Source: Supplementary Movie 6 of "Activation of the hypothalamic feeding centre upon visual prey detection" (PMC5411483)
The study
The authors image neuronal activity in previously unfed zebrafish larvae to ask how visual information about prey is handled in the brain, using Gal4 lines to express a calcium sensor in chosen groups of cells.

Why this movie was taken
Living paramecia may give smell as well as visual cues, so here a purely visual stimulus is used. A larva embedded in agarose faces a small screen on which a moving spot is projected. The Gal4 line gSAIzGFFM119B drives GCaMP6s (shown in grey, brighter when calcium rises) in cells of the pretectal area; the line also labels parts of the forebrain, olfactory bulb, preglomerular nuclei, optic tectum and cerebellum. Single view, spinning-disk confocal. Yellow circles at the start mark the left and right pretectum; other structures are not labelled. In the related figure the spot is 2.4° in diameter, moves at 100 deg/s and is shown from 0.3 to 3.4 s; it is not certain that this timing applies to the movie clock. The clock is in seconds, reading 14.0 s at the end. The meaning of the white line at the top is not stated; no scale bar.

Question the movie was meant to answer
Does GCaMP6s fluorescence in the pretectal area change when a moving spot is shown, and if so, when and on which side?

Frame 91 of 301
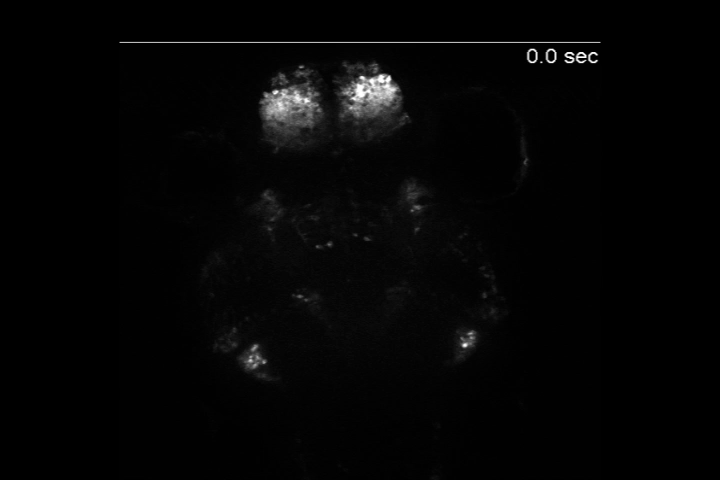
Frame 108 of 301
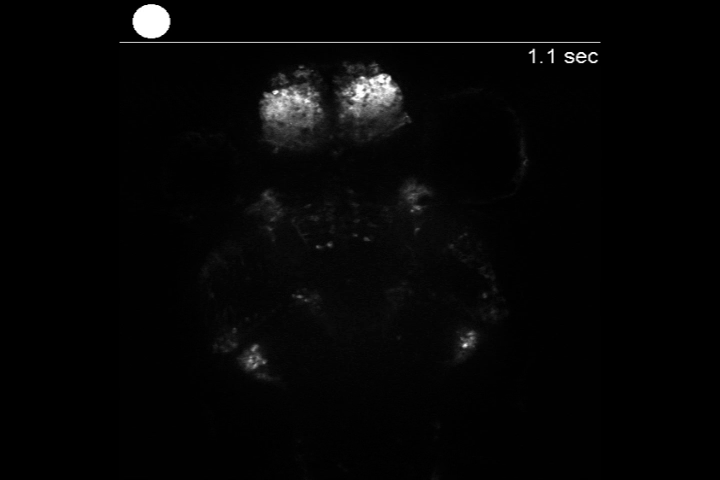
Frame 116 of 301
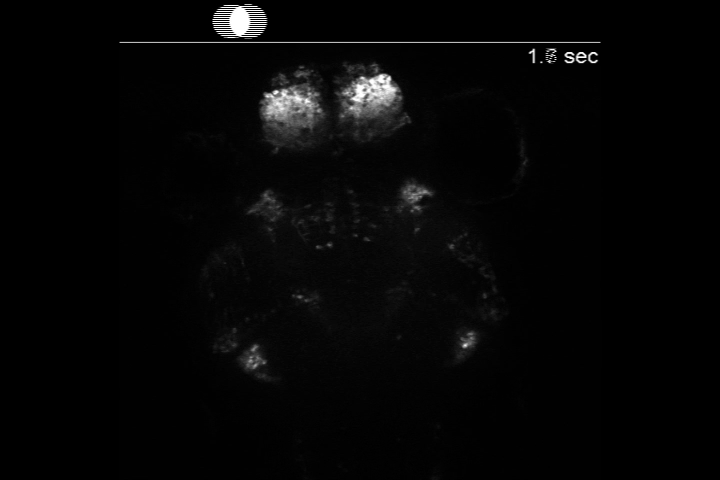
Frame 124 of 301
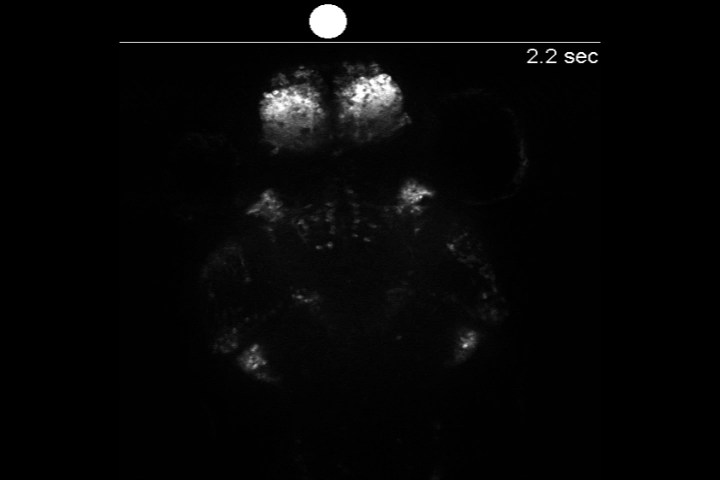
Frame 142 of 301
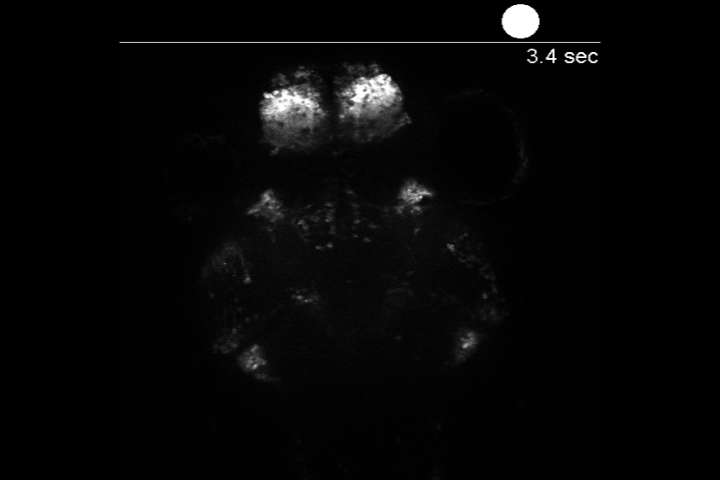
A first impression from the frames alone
The entry-side pretectum responds before the spot reaches the midline, so the two sides overlap instead of taking turns. Frames: the pretectum opposite the spot's entry side rises from about 0.8 s. The entry-side pretectum rises weakly from about 1 s, while the drawn spot is still far out in its entry half, and reaches half-maximum only about 0.3 s after the other side. Several cells between the pretecta brighten in the same period, and a faint line seems to run from the opposite pretectum toward the midline near the peak. Established: larval retinal axons cross almost completely, so a purely monocular crossed drive predicts a clear hand-over. Inference: the early entry-side signal comes either from overlapping frontal vision or from commissural relay between the pretecta. The steeper later part would then be direct crossed input.

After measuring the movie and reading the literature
Both prey-detecting sides respond before the midline
In one filmed sweep of a prey-like spot, and in four of four paramecium passes measured in two other movies, both sides of the pretectum began responding before the object reached straight ahead, with the opposite side first; the paper already plots this overlap, and the route was not tested.

A spot enters from the fish's left. Larval retinal axons cross (established), so the right side of the brain should lead, and it does. The right pretectum rises at 0.73 s and reaches half-maximum at 1.60 s. The left, on the entry side, follows by only about 0.2 s (0.93 and 1.80 s) and is at 56% of peak by 1.87 s. This is one sweep in one fish. A looser onset criterion gives no onset lag, but the half-maximum lag stands. Distant unlabelled sites hardly change, although sites close to the right pretectum do, and drift is subpixel.

The drawn spot is probably about half a second late: right-side signals start just before it appears (0.87 s), and Fig. 2f gives 0.3-3.4 s. Moving the midline crossing from 2.4 to about 1.85 s does not remove the early left signal.

The labelled tectum in the same frames hands over later: right half-maximum 1.3-1.4 s, left about 2.3 s. So the left pretectum runs ahead of the left tectum. This leans against the right eye simply seeing the spot early. It is not proof, because the left tectum also rises a little early (5% of peak at 1.2 s) and its labelled cells are few, with unknown receptive fields.

The overlap recurs in 4 of 4 paramecium events measured in Movies 4 and 5: the opposite side starts first and the same side starts before the midline. One Movie 5 position is interpolated, and wide-field crosstalk is possible. The paper plots it too: Fig. 2f for this recording, Fig. 2c for a free fish, and Supp. Fig. 8, where both pretecta respond to both hemifields.

The cause is untested. No one-eye, reversed-sweep or commissure test exists in these files. Direct retinal input is argued against by the paper's DiI figure. A commissural route stays open: cells between the pretecta brighten early, but no active fibre could be followed across the midline. The spared pretectum favours the opposite hemifield after ablation of its partner, while intact fish are nearly balanced, which would fit a lost relay but was never compared. Crossed relays for prey-like signals are known in tectum (Gebhardt 2019), and binocular pretectal circuits for whole-field motion.

Verdict: real, and essentially already plotted by the authors. What remains is a modest timing contrast between pretectum and tectum in one sweep.

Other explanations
1. Optical binocular overlap alone, about 40%. For: same-side onsets in Movie 4 lie at 15-21 deg; the left tectum, fed by the right eye, does show a small early rise (8 sd at 1.2 s). Against: that rise is only 5% of peak when the left pretectum is at 14%, and 22% vs 56% at 1.87 s; but labelled tectal cells are sparse with unknown receptive fields. Spot azimuth is unknown: 100 deg/s for 3.1 s would be 310 deg, impossible as one sweep on a 60 mm wall at 20 mm (inference). Eye angle not measured.
2. Commissural relay between pretecta as main cause, about 25%. For: cells between them brighten early; Supp. Fig. 8c is nearly balanced whereas after unilateral ablation the spared side prefers the opposite hemifield (Fig. 3d-e). Against: no active fibre followed across the midline; the one traced 119B cell in Fig. 3a projects to the inferior lobe; the data sets were not compared.
3. Drawn spot mistimed, about 80% likely, but a 0.5 s shift does not remove the effect.
4. Scatter, drift, movement, <5% as the whole effect: distant sites barely change, though sites near the right pretectum do; drift is subpixel; eye outlines shift only 1-2 px by 3.6 s.
5. General arousal or onset response, about 10-15%. For: telencephalon rises a little early. Against: flat cerebellum and an ordered tectum-pretectum sequence.

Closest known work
Nearest: PMC5411483 (source, opened): same cells, bilateral response to this spot and both-hemifield fields already plotted. Left as new: only the numerical lag and the tectum-pretectum timing contrast, in one sweep of one fish.
PMC6884480 (Gebhardt 2019, opened in passages): intertectal neurons respond to prey-like spots and carry signals to the tectum ipsilateral to the stimulated eye, tested after removing one eye. Same principle, different cells.
PMC8788132 (Tesmer 2022, opened in passages): torus longitudinalis makes tectal pyramidal neurons binocular; notes binocular pretectal circuits for whole-field motion, most likely via commissural interneurons. Different cells and stimulus.
PMC6783268 (Antinucci 2019, opened in passages): prey-responsive and hunting-initiation pretectal neurons near AF7; different line, no such lag found in the passages read.
PMC6441171 (Wang 2019) and PMC4281881 (Semmelhack 2014): search abstracts only.

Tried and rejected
Haze from the right side as the whole source of the early left signal; drift and eye motion; a pure delayed copy of the right side (best lag 0.07 s, rms 0.81, vs 0.36 for the mixture); a commissural fibre crossing the midline (no ridge there); the reader's later 'direct crossed input' from retina (no retinal arbours on these cells). Automated tracking in Movie 5 found too few positions for azimuth analysis. A small early rise in Movie 5 with prey at about -105 to -123 deg was seen but not scored; it does not fit a purely frontal field.

